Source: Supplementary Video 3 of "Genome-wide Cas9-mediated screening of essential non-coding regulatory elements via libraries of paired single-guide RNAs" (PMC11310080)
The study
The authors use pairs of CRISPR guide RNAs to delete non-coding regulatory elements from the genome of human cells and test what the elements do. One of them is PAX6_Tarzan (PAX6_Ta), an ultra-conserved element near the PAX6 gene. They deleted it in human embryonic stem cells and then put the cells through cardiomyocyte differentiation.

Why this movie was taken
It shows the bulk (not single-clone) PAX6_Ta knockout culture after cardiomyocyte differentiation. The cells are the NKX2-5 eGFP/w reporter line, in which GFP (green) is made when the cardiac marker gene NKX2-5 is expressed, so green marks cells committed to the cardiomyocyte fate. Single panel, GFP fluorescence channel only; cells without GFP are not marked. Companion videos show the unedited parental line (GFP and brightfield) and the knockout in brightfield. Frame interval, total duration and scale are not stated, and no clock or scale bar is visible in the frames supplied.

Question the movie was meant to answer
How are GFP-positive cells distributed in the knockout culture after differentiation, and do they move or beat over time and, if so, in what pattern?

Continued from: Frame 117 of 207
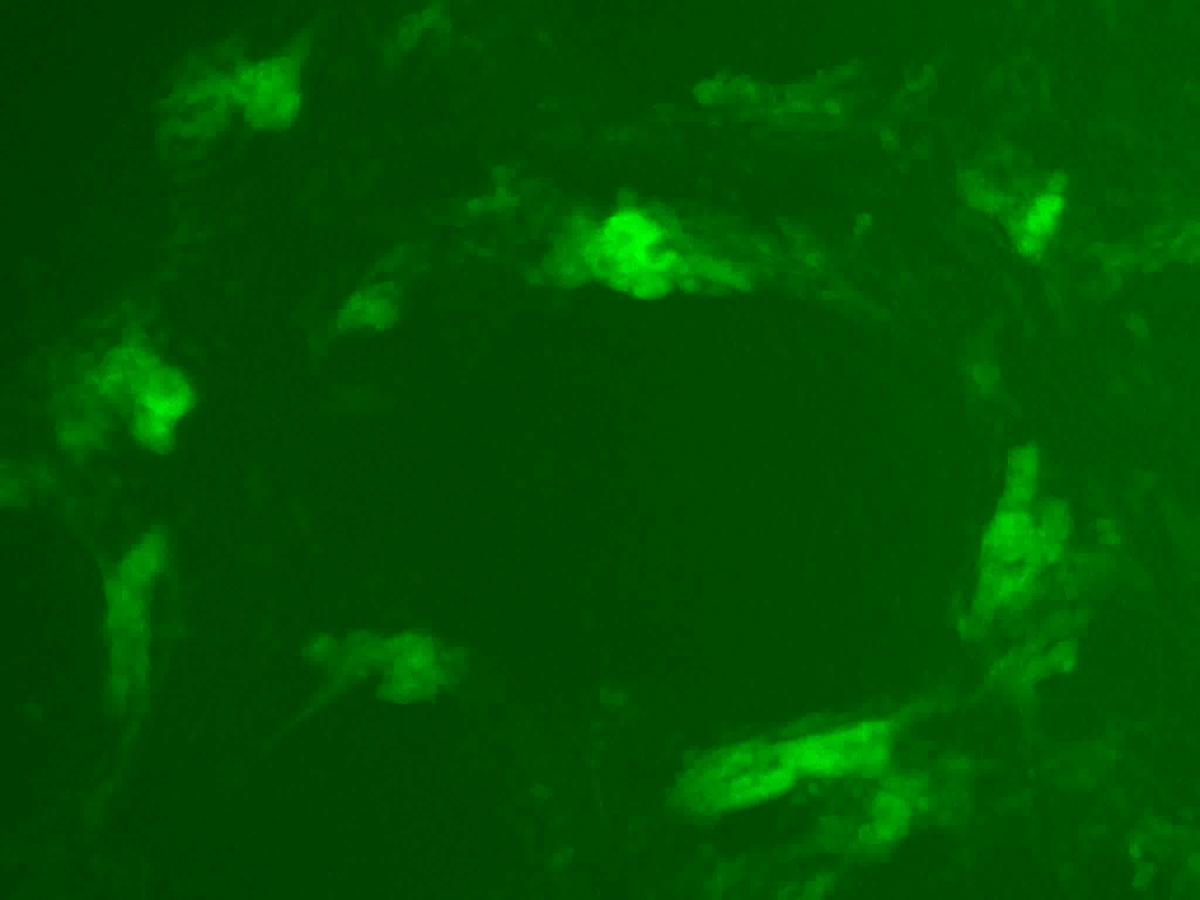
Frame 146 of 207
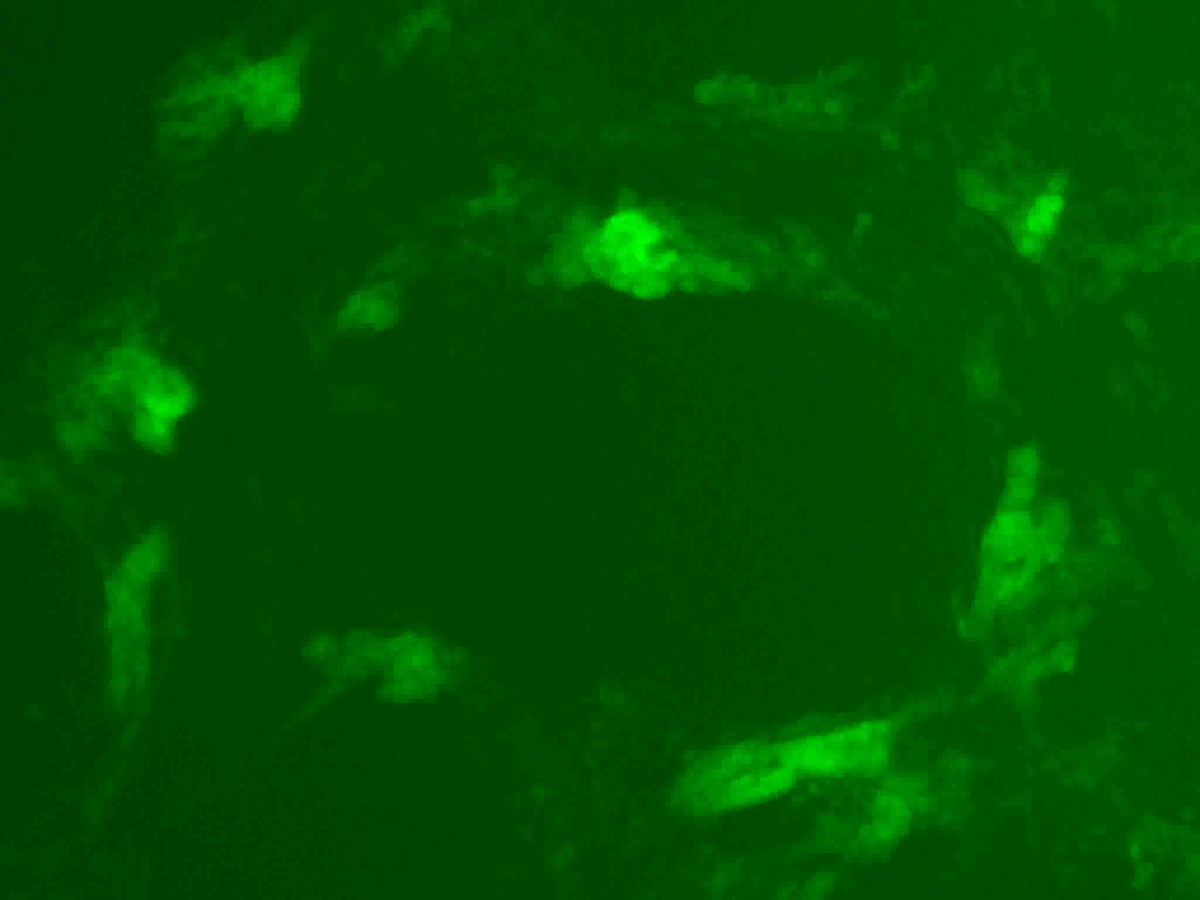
The NKX2-5-expressing tissue stays at rest, with every island and strand around the GFP-poor centre holding its length and place and no cell moving inward. The mottling that appears in that centre is compression, so it does not mean that cells there have begun making GFP. The extension from the cluster below the centre looks shorter for the same reason, since the cluster itself has not moved.

One explanation not yet considered is the recording conditions. Stem-cell-derived cardiomyocytes slow as they cool and stop near 20 °C (PMC10098744), so an unheated stage could make them pause, and strong blue excitation can also disturb cells. The companion recordings weaken the light explanation: the parental network beats rhythmically under the same GFP imaging, and the knockout tissue is just as still in brightfield. Cooling is not excluded, because the temperature during each recording is not stated, but it would have to have affected the knockout dish and not the parental one. A defect in differentiation or contraction in this culture is therefore the more plausible reading, though not proof that PAX6_Ta loss caused it.

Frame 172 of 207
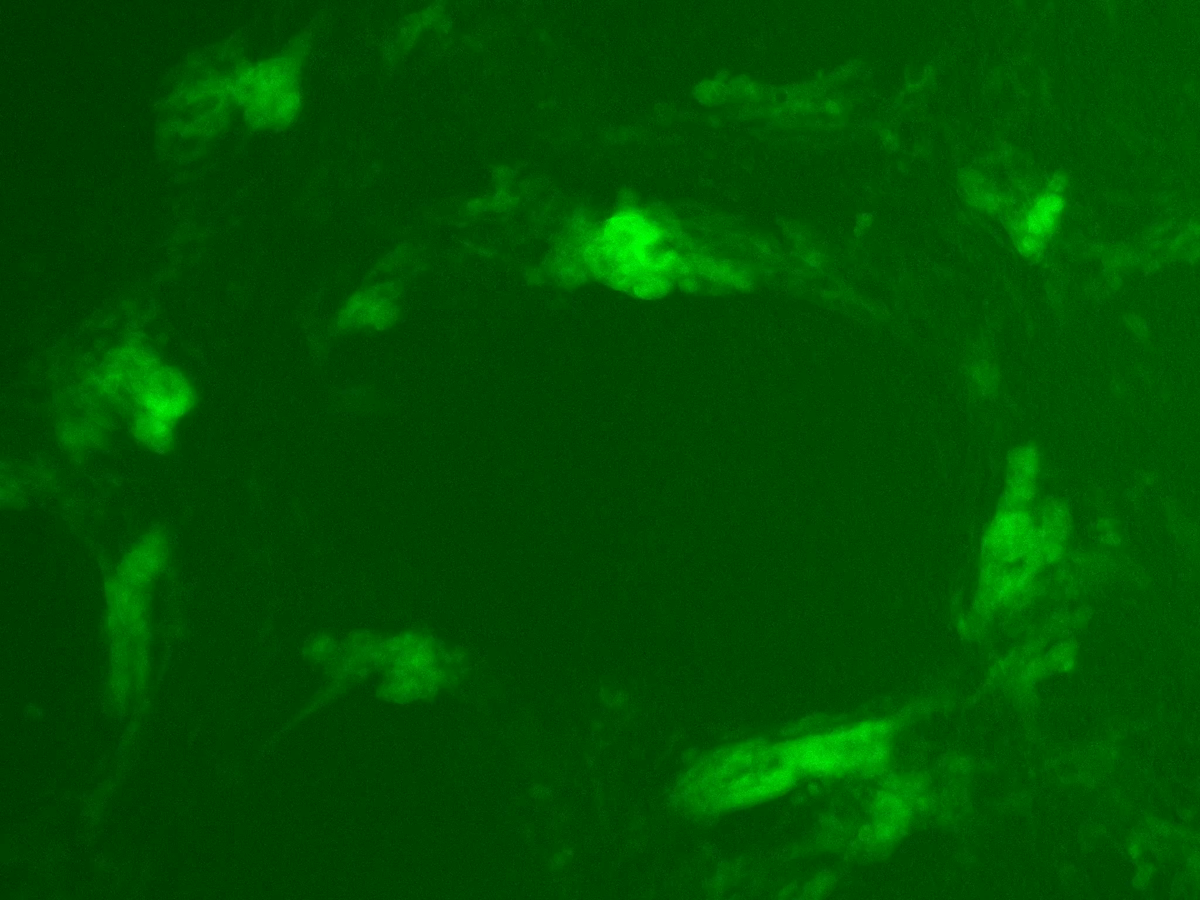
The NKX2-5-expressing tissue still does not beat: every island and strand around the GFP-poor centre keeps its length, outline and spacing. The extension from the cluster below that centre can again be followed along its full original course, and the centre is evenly dark, so neither retraction nor new GFP expression occurred there.

Faint GFP-positive cells arch away from the brightest cluster along the rim of the centre, and the larger strands also lie roughly along that rim. In the companion brightfield recording, the unmarked cells inside the centre follow the same circular course as thinly spread spindles, so the centre is a sparse patch of non-cardiac-looking cells, not an empty hole. Elongated cells commonly align with their neighbours and along boundaries, so the rim strands may simply share this whorl, or they may be held taut around the thinner patch. Any tension must be steady, because a beat along these strands should distort the rim and it holds its shape. This static arrangement is established tissue structure, not contraction, and does not by itself implicate PAX6_Ta loss.

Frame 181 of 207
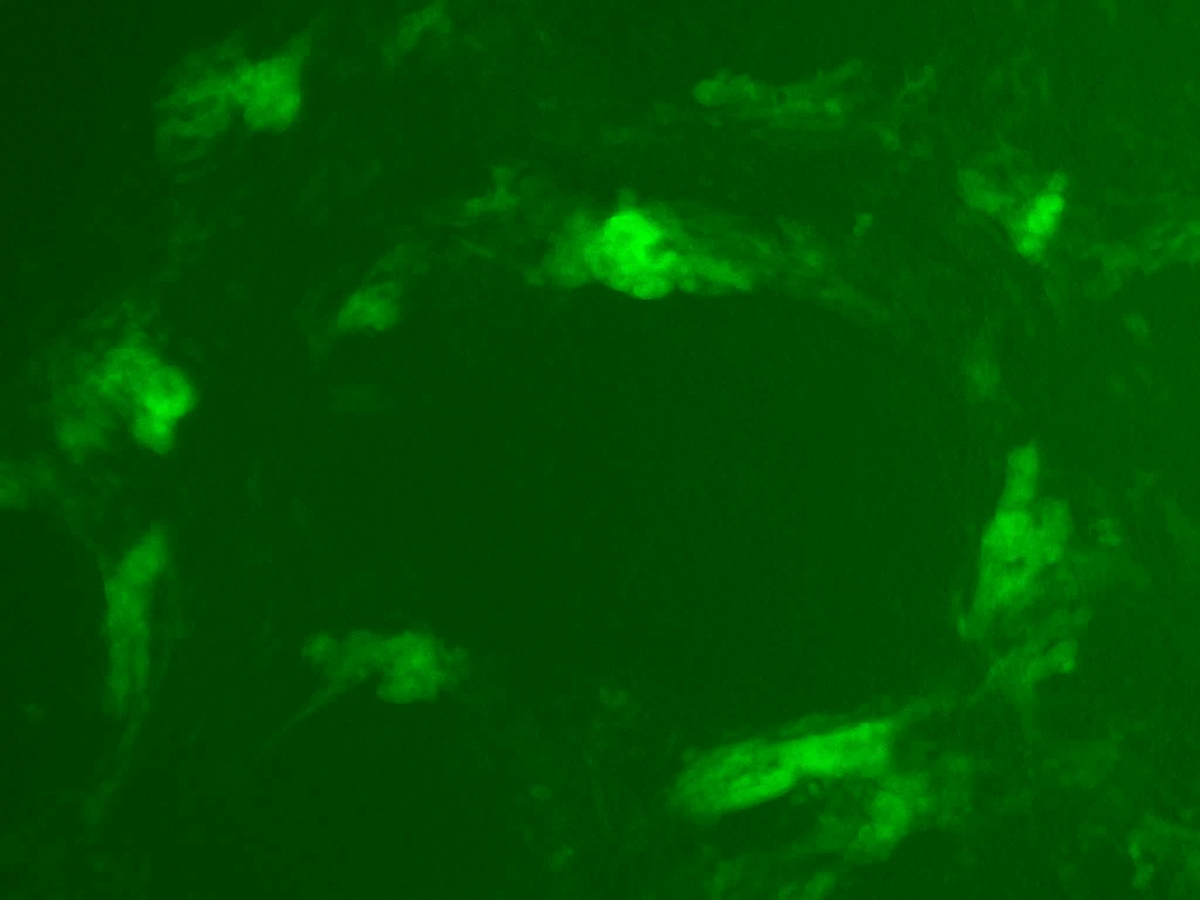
The NKX2-5-expressing tissue still does not visibly beat, and the most informative place is the rim of the GFP-poor centre, where the bright elongated strand sends a faint GFP-positive bridge toward the small group just below the neighbouring tall cluster. If this bridge is continuous tissue, shortening at either end should pull on it and shift the other, yet the strand, bridge and group keep their lengths and spacing through these closely spaced moments.

The bridge could also carry excitation if its cells share gap junctions, which GFP cannot show. An impulse arising in either group might then recruit both, so their joint stillness suggests that neither fired during this interval, or that firing produced too little force to see. Poor coupling between islands would not explain it, because an uncoupled island with its own pacemaker activity could still beat alone. This short interval adds no evidence about PAX6_Ta.

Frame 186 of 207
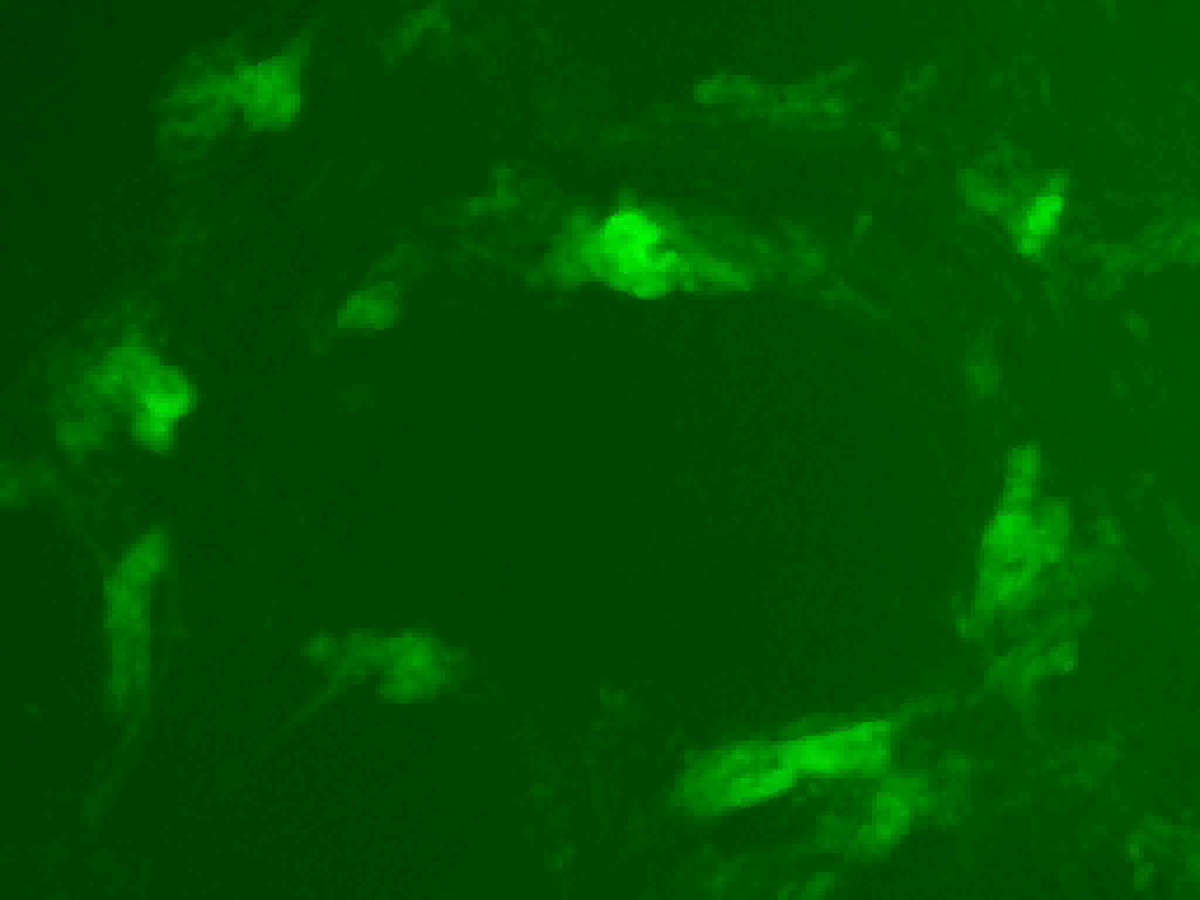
The NKX2-5-expressing tissue stays mechanically quiet over these five frames: the cluster below the GFP-poor centre, the strand beside it and the brightest island keep their outlines and spacing. The centre's coarser, patchy texture in the latest frame comes from compression, so it does not show cells there gaining or losing GFP. The small dim group at its lower edge also stays in place, giving no sign of passive pulling by unmarked neighbours.

An interval this short cannot separate a resting phase from an inability to beat. Its steady GFP is expected in either case, because reporter protein made earlier persists for hours or longer in most cells, so some cells could even have lowered NKX2-5 transcription without dimming here. The signal therefore records cardiac commitment up to now, and says nothing about current contractile maturity or the effect of PAX6_Ta loss.

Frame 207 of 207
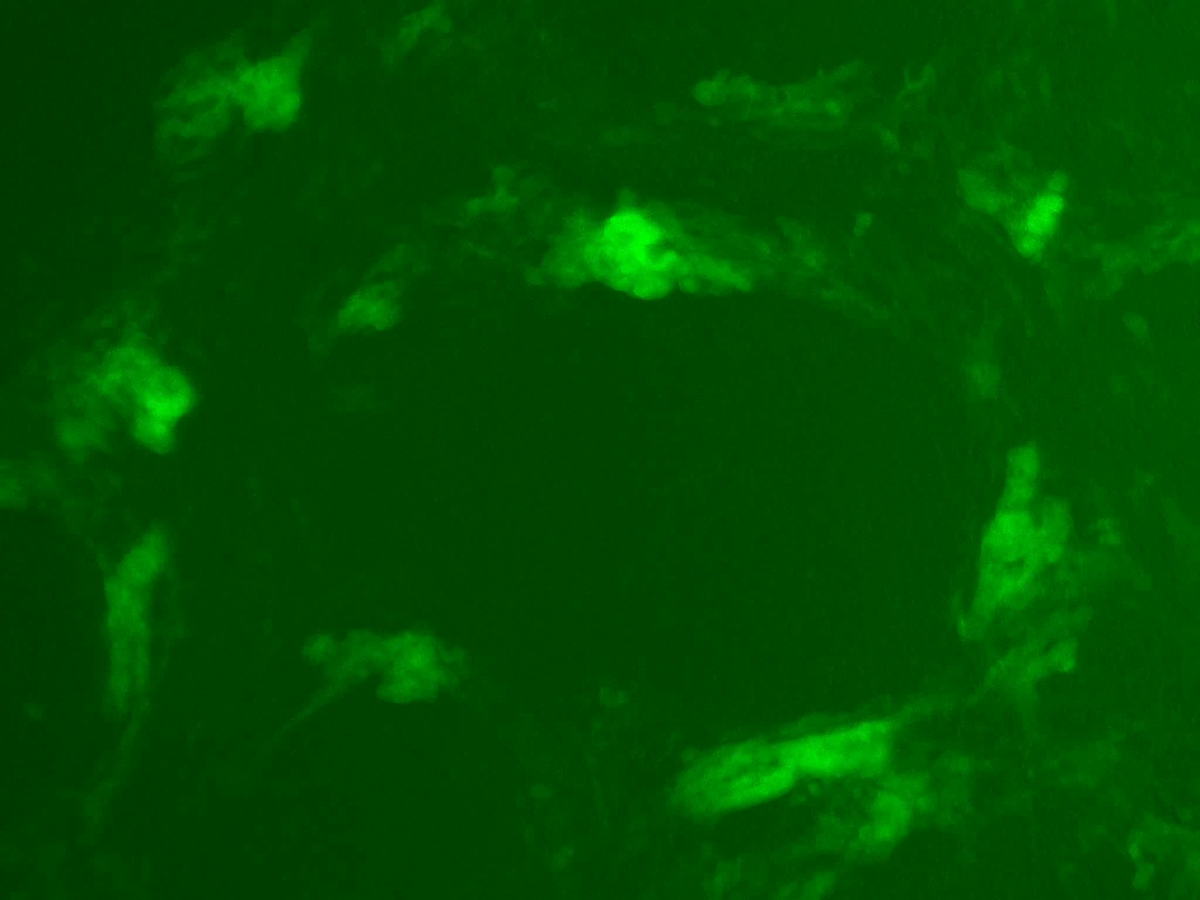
The NKX2-5-expressing tissue ends the movie as it began, as separate cardiac-committed islands and strands around a GFP-poor centre, with no beat in any frame. The faint GFP-positive bridge is resolved as a nearly continuous process from the strand to the small group just below the tall cluster, and strand, bridge and groups hold their lengths, so no visible pull passes along this possible mechanical link. The whole field has dimmed slightly since the start, but the islands lose no more than the background does, so their GFP has not fallen.

The knockout population can therefore still activate NKX2-5 in some cells, although these may include unedited ones. The parental companion movie, almost equal in frame number, shows about four and a half full beats, each taking about 45 frames. If the two were filmed at a similar rate, this culture should have shown several beats and showed none. Commitment and contraction are separate steps: sarcomere assembly, calcium cycling and pacemaker activity must follow, and any of them could be lacking here. NKX2-5-positive cells that never contract have been described in other human stem cell work (PMC3546995). The contrast supports impaired cardiac differentiation or function after PAX6_Ta loss, but very rare or weak beats and a difference between dishes remain possible.

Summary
This culture contains human embryonic stem cells driven toward heart muscle, only some of which made GFP from the NKX2-5 locus. At frame 1, these cardiac-committed cells form separate islands and elongated strands, roughly a fifth of the field, around a GFP-poor centre. The same arrangement persists at frames 47, 90, 172 and 207, with no visible contraction, migration or spread of GFP. Apparent fading of fine extensions, as at frame 47, reflected compression, since the extensions are present again at frame 172. The field dims slightly, islands and background by the same amount, so the cells do not lose GFP. No real times can be given because the frame interval is unknown.

In beating cardiomyocytes, action potentials admit calcium, internal stores release more, and sarcomeres shorten; gap junctions can spread excitation between cells. NKX2-5 activation precedes or accompanies the building of this machinery but does not prove that it works: NKX2-5-positive cells that never contract are known (PMC3546995). The tissue could therefore be immature, lack pacemaker drive, beat rarely or weakly, or be suppressed by cooling, which stops such cells near 20 °C (PMC10098744). GFP persists too long to distinguish these.

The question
The movie answers both parts for this field. GFP-positive cells are patchy, clustered around a GFP-poor centre, with dimmer cells between some islands (frames 1, 172 and 207). They do not move or beat: comparison of all 207 frames finds no displacement in any island, so there is no contraction pattern to describe. The parental companion movie, examined the same way, shows what a beat looks like. Its GFP-positive network covers about 70% of the field and contracts rhythmically about every 45 frames, with movements some twenty times larger than the smallest that would have been detected here. The companion brightfield recording of this knockout field is equally still, so unmarked cells are not beating either, and GFP excitation is an unlikely cause. The contrast supports reduced cardiac differentiation and absent visible beating after PAX6_Ta deletion. It is not proof: there is one field per condition, the culture is bulk, frame rates and temperatures are unstated, and dishes can differ.

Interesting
First, several strands and faint cells follow the rim of the GFP-poor centre, and brightfield shows that this centre holds sparse spindle-shaped cells in a whorl. Cells may simply align with each other, or the rim may be under tension. I am confident of the arrangement but not of its cause; nuclear, fibroblast and smooth-muscle staining, then laser cutting of the rim to measure recoil, would test it.

Second, GFP brightness differs strongly between islands and surrounding cells. The brightest islands are thick, raised clumps in brightfield, so stacking probably contributes, but expression level or differentiation stage may too. Confocal imaging with NKX2-5 and troponin staining, plus genotyping of sorted bright and dim cells, would separate these and show whether editing tracks with GFP.

Third, a faint GFP-positive bridge links the elongated strand at the centre's rim with a neighbouring small group. It could couple them mechanically or electrically. Continuity is probable, coupling speculative; connexin-43 staining, calcium imaging and pacing one end would test it, and would show whether the quiet cells can contract when stimulated.

